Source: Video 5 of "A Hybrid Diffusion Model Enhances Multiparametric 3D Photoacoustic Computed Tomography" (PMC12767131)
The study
The authors image live animals with pulsed laser light and a hemispherical array of 1024 ultrasound elements, and test whether a diffusion-based deep learning model can recover full-array image quality from fewer elements.

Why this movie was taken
It is part of the dynamic imaging tests with a 256-element cluster. It shows the kidney region of a live rat given indocyanine green (ICG), a light-absorbing contrast dye. The file has no detailed caption; the kidney is identified from the text's order of videos. Four panels, left to right: all 1024 elements (reference); 256 clustered elements, unprocessed; the model's output from the 256-cluster data when trained from scratch; its output when first pretrained on sparsely sampled data, then fine-tuned (transfer). Colour is normalised photoacoustic amplitude, dark blue (minimum) to yellow (maximum). The printed clock runs from 0.00 to 44.27 s; the injection time is not marked. No scale bar; one volume of this system spans 12.8 mm per side.

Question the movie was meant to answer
How does the signal in the kidney region change over time with the dye, and how do the four versions compare in structure and time course?

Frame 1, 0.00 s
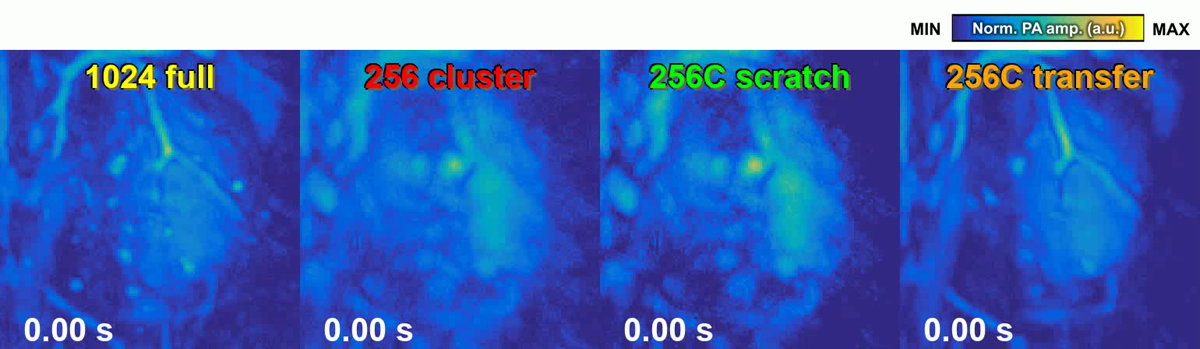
The rat kidney is a dense vascular organ that takes up roughly a fifth of cardiac output. Blood enters through the renal artery, fans out through branching arteries to the cortical glomeruli and peritubular capillaries, and leaves by the renal vein. Laser pulses heat absorbers, chiefly haemoglobin and, once injected, ICG, and the resulting ultrasound maps them. ICG binds plasma proteins, so it is barely filtered and is cleared by the liver. A rise in kidney signal should therefore report dye-laden plasma filling the vessels, not urine formation, and a fall should report washout and dilution.

At the start, the tissue absorbs only modestly. In the 1024-element reference, a vessel runs to a fork at the edge of a rounded, faintly absorbing body, probably the kidney, with fine branches crossing it. This fits a haemoglobin baseline before dye arrives; nothing in the frame yet marks an injection.

With 256 clustered elements, the fork dissolves into a diffuse column over the rounded body and a strong spot at the fork's short inner limb, which is much weaker in the reference. The scratch model keeps both, so neither should be read as anatomy in its own right. The transfer model restores the forked vessel and fine branches, though it shows fewer of the small punctate sources.

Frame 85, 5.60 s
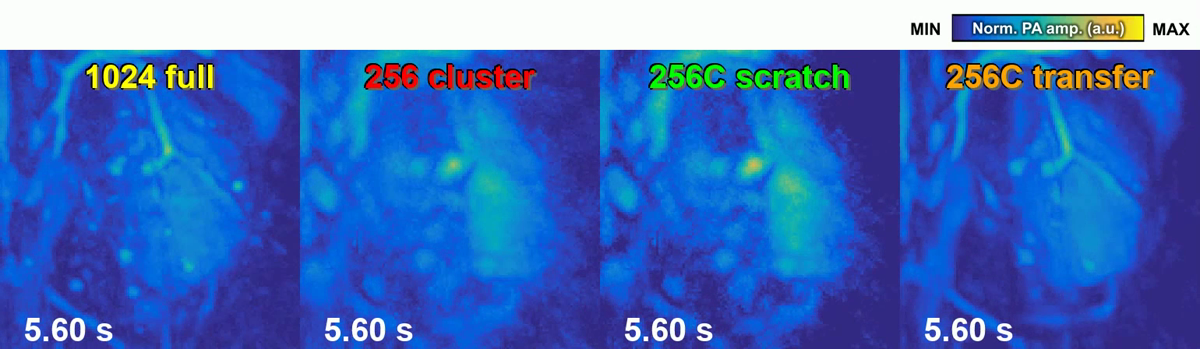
Breathing, rather than dye arrival, probably dominates this interval. In the reference, the forked vessel blurs and dims near 1.87 s, recovers, weakens again near 4.67 s, and is back close to its starting place and strength at 5.60 s. The neighbouring lobe slides downward by much more at 3.73 s and again at 4.67 s, each time returning within a frame or two, as expected if the diaphragm pushes abdominal organs with each breath. A bolus would instead raise signal through the vascular tree and hold it for seconds. Between breaths the stem stays near 0.44 of the display range and the kidney body near 0.22, so no dye inflow is evident yet.

One punctate absorber beside the kidney stays in place while the lobe slides past, so it probably belongs to the less mobile body wall.

The transfer model follows the shifted organ but not the fork's strength: it keeps the stem unchanged at 1.87 s, weakens it far more than the reference at 4.67 s, and misses the punctate source. The strong spot in the unprocessed and scratch versions remains strong at 1.87 s while the reference vessel fades, further evidence that it does not report vessel signal faithfully.

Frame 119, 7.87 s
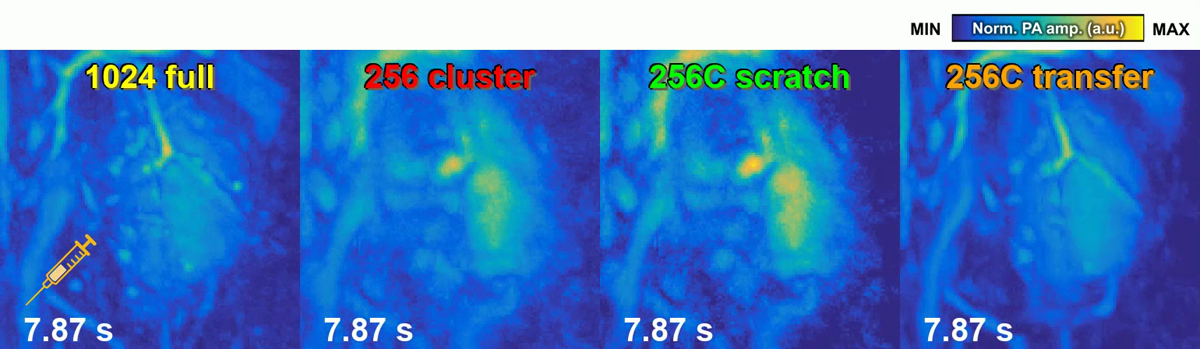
Dye-laden plasma is probably now entering the kidney. A syringe mark appears at 6.53 s, which makes the earlier frames most likely a pre-dye baseline. In the reference, the forked vessel begins to strengthen by 7.60 s, and at 7.87 s the rounded kidney body steps up from about 0.22 to 0.28 of the display range, across its whole extent. Filling of many parenchymal vessels at once is what a bolus would produce in a high-flow organ, whereas breathing mainly shifted and dimmed structures. A few frames of brightening are not yet proof, and the rise must persist.

A wide vessel beside the kidney, hardly visible before, appears at 6.27 to 6.40 s, just before the mark. It fades by 6.93 to 7.07 s, then returns from 7.20 s and is weakening again by 7.87 s. A vessel that comes and goes around the injection is probably a large vein carrying concentrated dye toward the heart in two pushes, about a second before the kidney brightens. Breathing could contribute to the gap at 6.93 s.

All versions register the rise. The unprocessed and scratch images show it as a strong, shapeless column, while the transfer model keeps the reference's fork, kidney outline and more modest increase.

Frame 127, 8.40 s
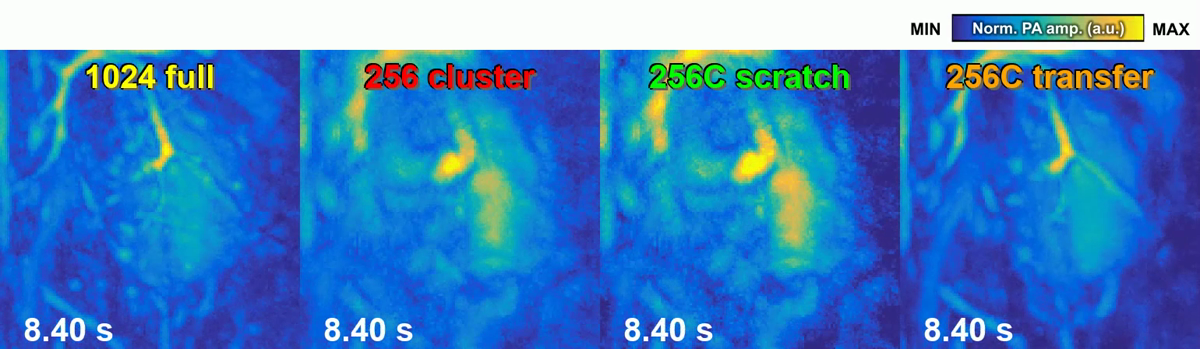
Dye-laden blood keeps building up in the larger vessels while the kidney body has nearly finished its rise. In the reference, the forked vessel's stem reaches about 0.71 of the display range at 8.40 s and is still climbing, and the long vessel on the opposite side of the field brightens with it. The kidney body instead levels off near 0.31 from 8.27 s, about 40% above its baseline. An organ that fills and levels off before a vessel is not being fed by that vessel, so the fork is probably a vein or a body-wall vessel and not the renal artery. Early, fast filling is what the kidney's short transit and high blood flow would give. The wide vessel beside the kidney has faded, and the syringe mark is gone by 8.13 s, together fitting the end of injection.

At 8.13 s, bands cross the reference kidney as the fork shifts, and both reverse by 8.27 s, probably a breath. The transfer model largely misses them, yet follows the slower vessel rise.

The strong spot in the unprocessed and scratch images now intensifies and extends along the fork, so it probably is smeared vessel signal from the fork's inner limb, with exaggerated strength and distorted shape.

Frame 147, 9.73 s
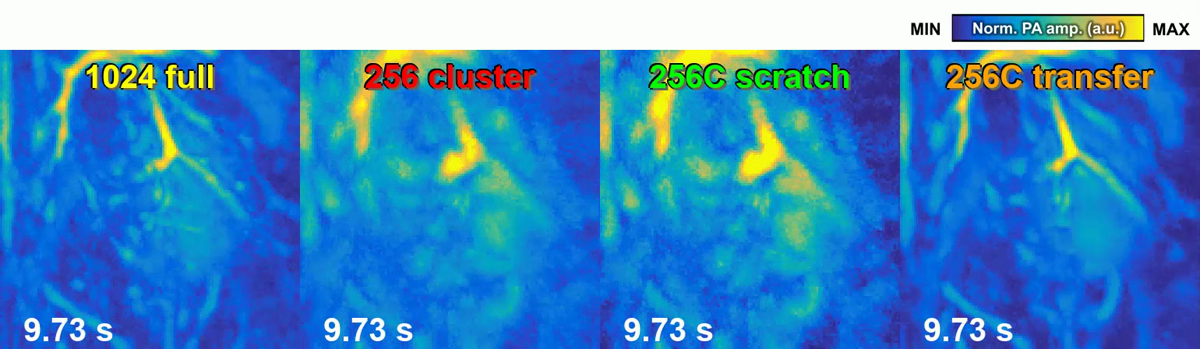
Dye-laden blood now fills more of the forked vessel. In the reference, the stem keeps strengthening to about 0.9 of the display range, and by 9.60 to 9.73 s the long branch along the kidney's edge is clearly bright. The stem leading its branch would fit dye moving outward from the stem, but the fork also settles in a slightly new position at 9.60 s, and the branch was already visible as a line in breath-displaced frames at 8.13 and 8.53 s. Tissue position therefore explains part of the delay, and the direction of flow stays open.

At 9.33 s the fork briefly dims and the kidney slides downward, then both recover by 9.60 s, probably a breath superimposed on the slower rise.

The kidney body is slightly fainter than at 8.40 s but remains near 0.29 to 0.30, about a third above its pre-dye level. A small early peak followed by a held level fits a first pass of dye through renal vessels and then mixed blood. The neighbouring mobile lobe starts to brighten, from about 0.15 to 0.21.

The transfer model captures the branch filling and the breath, but draws the branch broader and smoother. The unprocessed and scratch versions now show a recognisable fork, and their column over the kidney fades as the reference body eases, so it follows the body's timing while exaggerating its strength.

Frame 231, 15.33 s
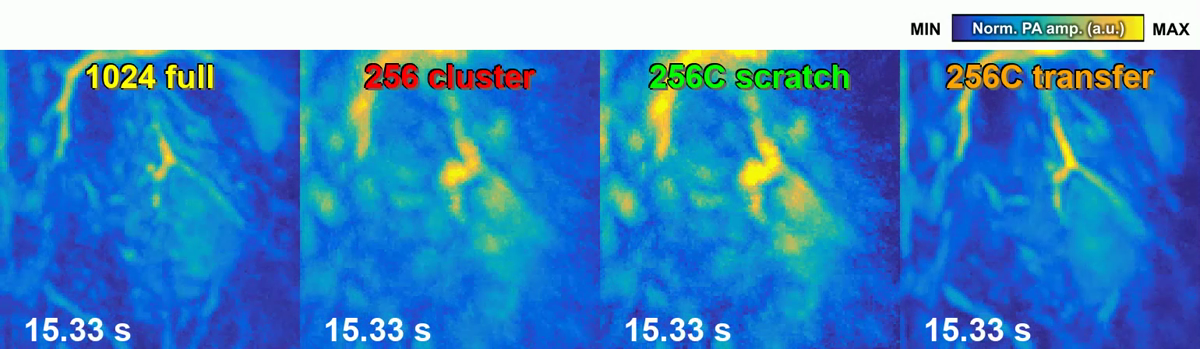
Dye-laden blood now probably fills the whole forked vessel. In the reference, the stem is strongest from about 9.7 to 12 s, while the branch along the kidney's edge reaches its high near 11.60 s and the short inner branch becomes a continuous line. The fork also settles about 0.3 mm lower near 11 s (if the panel spans 12.8 mm) and stays there, so part of the branches' sudden gain may be a change of posture. The stem eases to about nine-tenths of its dye gain by 14.40 s, which could be dilution of the first pass; the junction is at the top of the display range and cannot show it.

The neighbouring mobile lobe behaves differently: between breaths it climbs from about 0.21 to 0.35 of the display range and keeps rising after the vessels have peaked. A blood pool should follow the vessels, so this organ is probably taking up dye, as liver would.

The sharp loss at 15.33 s is more likely a breath: the stem and edge branch fade while the kidney sits lower, as in earlier breaths. The kidney body holds at 0.29, still about a third above baseline, without further accumulation.

The transfer model follows the filling and displacement, but keeps the stem and branches too strong at 15.33 s, understating this transient loss.

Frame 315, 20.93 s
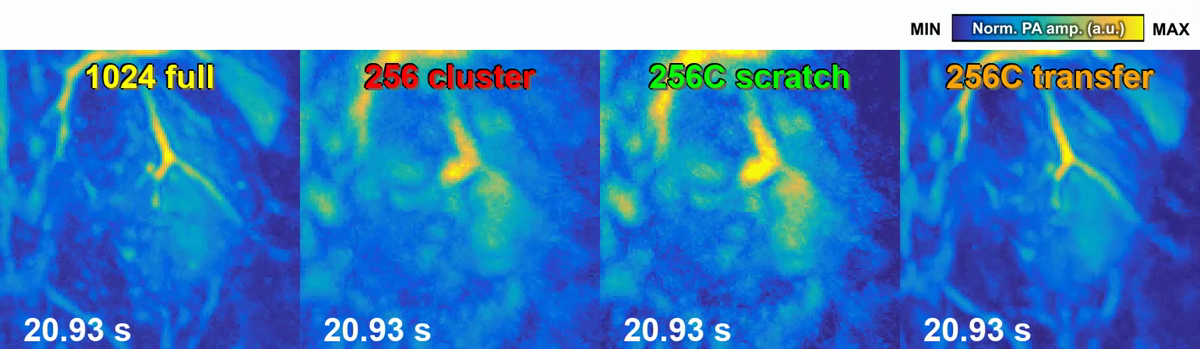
Dye is now washing down in the vessels while the neighbouring lobe keeps gaining it. In the reference, the stem, edge branch and opposite long vessel recover by 16.27 s as the kidney returns upward, confirming that the loss at 15.33 s was a breath. Compared between breaths, however, all three have fallen by about 20 s to roughly 70% of their peak gain over baseline. Three separate vessels falling together over several seconds fits mixing and dilution of the first pass, with liver extraction beginning. In mice, ICG signals in the kidney and great veins likewise peaked within about 30 s and then decayed gradually (PMC5909364).

The mobile lobe meanwhile rises to about 0.42 of the display range, nearly three times its baseline. One organ climbing while vessels fall cannot come from a common display scale, and fits hepatic uptake better than a splenic blood pool.

A smaller downward shift at 18.13 s reverses by 19.07 s. The kidney body stays steady near 0.28, holding most of its early gain, as expected for mixed plasma dye without trapping.

The transfer model matches the fork's geometry and decline, though it smooths fine kidney texture. The unprocessed and scratch versions still place a bright patch inside the kidney that the reference lacks, so it should not be read as local dye uptake.

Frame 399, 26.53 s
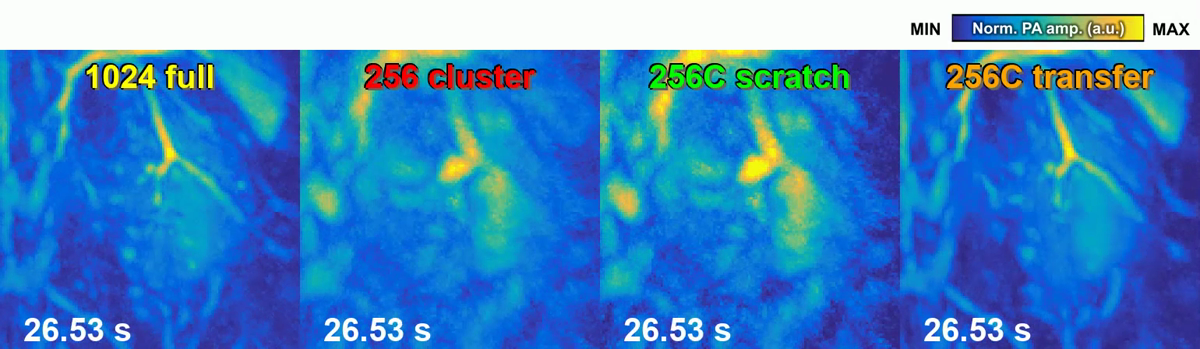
Vessel dye keeps falling slowly beneath the breathing. In the reference, the forked vessel stays strong at 21.87 s, breaks up and loses most of its stem at 22.80 s, then regains its shape within a few frames. The long vessel on the opposite side of the field barely changes at 22.80 s. Plasma dye is shared by all vessels, so a loss confined to the fork points to a breath moving or blurring the tissue around it, not to clearance.

After recovery, the stem, edge branch and long vessel all read lower at 25.60 to 26.53 s than near 20 s, with about 55 to 60% of their peak gain left. Because the opposite vessel falls too, this is probably real dilution and uptake. The inner branch's sharper drop near 23.3 s is different: the fork then steps back part of the way toward its earlier position, so that drop is probably positional.

The mobile lobe climbs further, to about 0.49, as it would if hepatocytes were extracting dye. The kidney body holds near 0.28, above baseline but not accumulating.

The transfer model follows the loss and recovery, but at 22.80 s draws the stem more continuous than the reference, again softening the breath.

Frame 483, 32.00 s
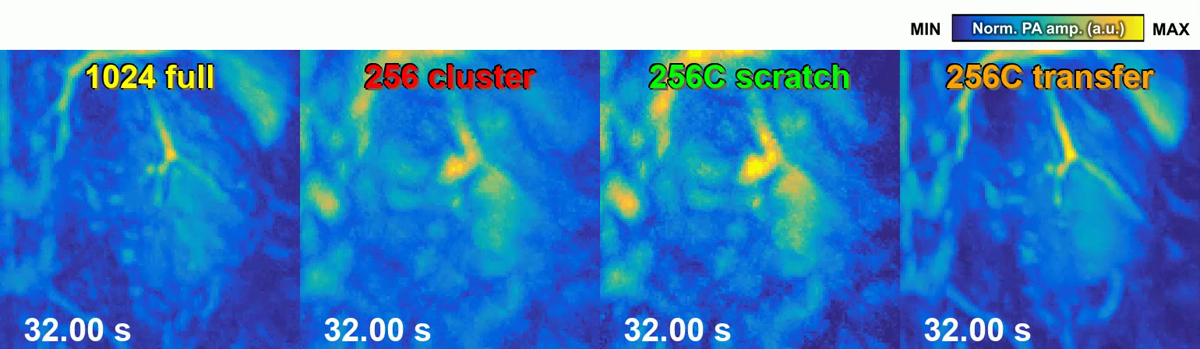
The lobe's dye content keeps rising and vessel dye declines only slowly now. In the reference, the forked vessel loses much of its stem and edge branch at 27.47 s as the neighbouring lobe slides downward. By 28.33 s both branches are back. Liver uptake cannot reverse within a second, so this was a breath. A milder displacement follows at 31.13 s.

Between breaths the stem, edge branch and long vessel retain roughly half of their peak gain, only slightly less than at 26.53 s. A fast fall followed by a slow one fits early mixing of the bolus and then slower removal from well-mixed plasma. The mobile lobe reaches about 0.50 to 0.52, more than three times its baseline.

At 32.00 s the stem has partly recovered but the edge branch stays faint. Frames just before and after this one also show brief displacements, about every 0.4 s, so incomplete return after a breath is the simpler reading. That is much faster than the 54 breaths per minute in an example trace from a rat under isoflurane (PMC11979124), suggesting rapid, light breathing.

The kidney body stays near 0.28 to 0.29 without accumulating. The transfer model follows the loss at 27.47 s, but at 32.00 s keeps the fork and inner branch stronger than the reference.

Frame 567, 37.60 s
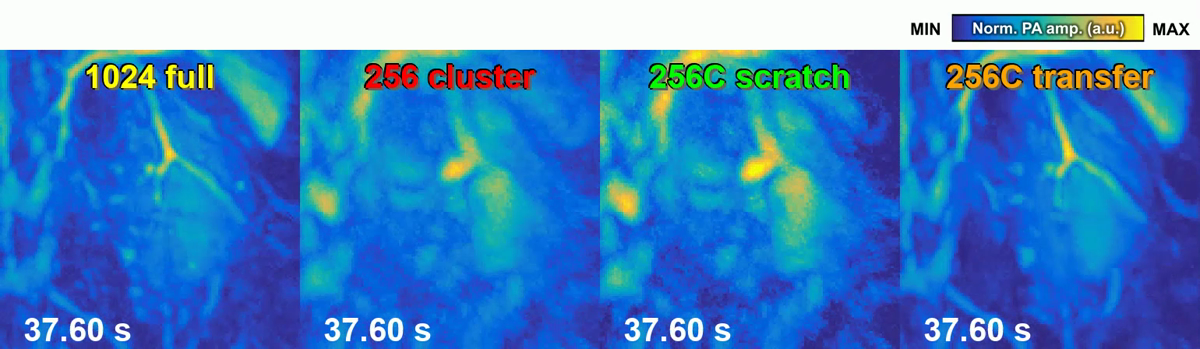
Breathing explains the abrupt changes here, while vessel dye drifts down slowly and the mobile lobe still gains. In the reference, the branch along the kidney's edge, faint at 32.00 s, is continuous again by 32.93 s. This confirms incomplete return after a breath, since diluted dye would not come back within a second. In the settled positions at 34.80, 35.73 and 37.60 s the fork differs little, but compared with 28 to 30 s the stem and long vessel are slightly lower, with just under half of their peak gain left. The lobe at the same settled positions has risen to about 0.55. This opposite drift fits dye passing slowly from plasma into the liver.

At 33.87 s, the fork and edge branch look slightly stronger while the neighbouring lobe sits lower and sharper and bands cross the kidney. All this reverses by 34.80 s, so motion can raise apparent signal as well as lower it. Another breath shifts and dims the lobe at 36.67 s; such displacements now recur about every 0.4 s.

The kidney body keeps its early gain, near 0.28, with no further rise. The transfer model matches the settled fork but largely misses the 33.87 s displacement and bands, and at 36.67 s weakens the stem slightly more than the reference does. Its errors are therefore not always a softening of breaths.

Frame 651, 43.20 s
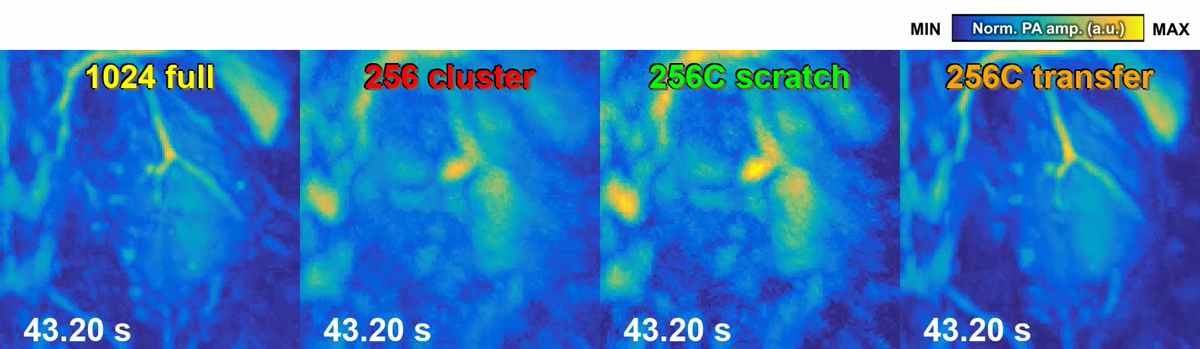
The mobile lobe continues to load with dye while vessel signal slips only slightly. In the reference, the forked vessel keeps nearly the same strength at 38.53, 40.40 and 41.33 s, with about 43% of its peak gain left, and the opposite long vessel agrees. Its slight weakening at 43.20 s follows the same slow drift, though one sample alone could be breathing position. The lobe between breaths reaches about 0.58 to 0.60 of the display range, some four times its baseline, with its rise slowing as less dye remains in the vessels, as uptake from plasma should.

Breaths now recur about every 0.4 s, including those at 39.47 and 42.27 s, when the lobe slides downward and then returns. It is sharp and strong in the first but mostly faded in the second, while the fork shifts only slightly and stays bright. The lobe is probably caught at different breathing phases or depths, since dye content could not swing so quickly. The punctate absorber again stays put, supporting its body-wall origin.

The kidney body stays near 0.28, above its pre-dye 0.22. The transfer model matches the settled fork, but understates the lobe's change at 39.47 s and keeps it strong at 42.27 s.

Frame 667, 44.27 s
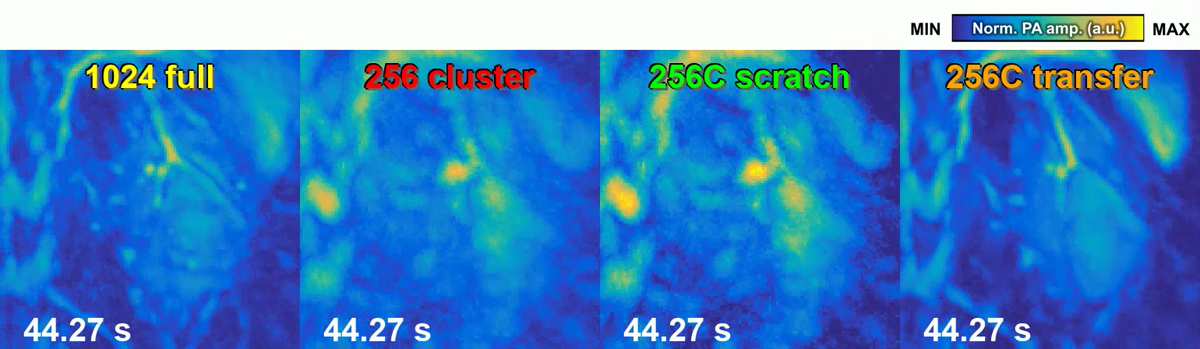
The movie ends as a breath probably moves the organs around vessels that still carry some dye. In the reference, the fork's stem stays strong from 43.20 to 44.13 s, then by 44.27 s the stem and edge branch dim, the neighbouring lobe stretches downward and fades, and faint bands cross the kidney. Liver clearance could not remove this much dye in 0.14 s, and the long vessel on the opposite side barely changes. A smaller movement at 43.87 s, with the lobe slightly lower and bands in the kidney, has reversed by 44.13 s.

One second is too short to show clearance, but against the whole movie the change is clear. Between breaths, the stem, edge branch and long vessel now keep only about 40 to 45% of the gain they reached near 12 s. The mobile lobe has risen from about 0.15 to 0.6 of the display range, probably by hepatic uptake. The kidney body filled early and has kept most of its gain, 0.28 against 0.22 before dye, which fits plasma dye in its vessels, although overlying tissue cannot be excluded.

The transfer model follows the final displacement and the fork's weakening, but keeps the lobe far stronger than the reference. Its vessel time course is more trustworthy than its account of moving organs.

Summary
The kidney receives a large share of cardiac output, and protein-bound ICG should stay mostly in its plasma, so photoacoustic signal here should report vascular dye rather than urine. From 0 to about 6 s the reference shows a haemoglobin baseline, with breathing moving and dimming structures. A syringe mark is present from 6.53 to 8.00 s, and a wide vessel, probably a vein carrying the injected dye, appears and fades around it. The presumed kidney body fills quickly, from 0.22 to 0.31 of the display range by 8.3 s, then holds near 0.28 to 0.29. The forked vessel and the long vessel opposite fill more slowly, peaking near 10 to 12 s. They then fall, quickly to about 70% of their gain by 20 s and slowly to 40 to 45% by 44 s. The mobile lobe does the opposite, rising throughout from about 0.15 to 0.6, probably by liver uptake. Fast losses, such as those at 15.33, 22.80, 27.47 and 44.27 s, reverse or accompany organ displacement, so they are probably breaths.

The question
The movie largely answers this. Vessel signal rises after the syringe mark, peaks and partly washes out (compare 0.00, 11.60, 20.93 and 43.20 s); kidney-body signal rises by about a third and stays; lobe signal accumulates. Vessels and lobe move in opposite directions, so a changing display scale cannot explain both. Absolute perfusion is not measured, because amplitude is normalised and there is no dye-free control.

For structure, the transfer model restores the fork, branch and organ outline. Its typical image correlation with the reference is 0.94, against 0.74 unprocessed and 0.71 from scratch. All versions follow the fork's time course, but the unprocessed and scratch images inflate the kidney signal as a column and show the lobe poorly. The transfer model recovers the lobe's rise, yet loses punctate sources and fine texture and sometimes misrepresents breaths (1.87, 4.67, 15.33 and 44.27 s).

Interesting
First, the lobe's rise follows the accumulated vessel signal, whereas vessel signal at the moment explains almost none of it. That is the behaviour of an organ extracting dye, so liver is likelier than spleen. Confidence is moderate, since breathing moves it and liver signal in mice peaked within about 30 s (PMC5909364). Respiratory gating, several-wavelength unmixing and minutes-long recording would test this.

Second, the rounded body has nearly its full gain at 7.87 s, when the fork has about a fifth of its own. The fork is therefore probably a vein or a body-wall vessel, not the renal artery. Confidence is moderate. Depth-resolved volumes, Doppler ultrasound or brief renal artery occlusion would decide.

Third, the fork's stem brightens roughly a second before its long branch, but the tissue shifts by a few tenths of a millimetre at 9.6 and near 11 s, and partly back near 23.3 s. The apparent filling order may be partly positional, so confidence in any flow direction is low. Gated arrival-time maps over repeated small boluses would show it.

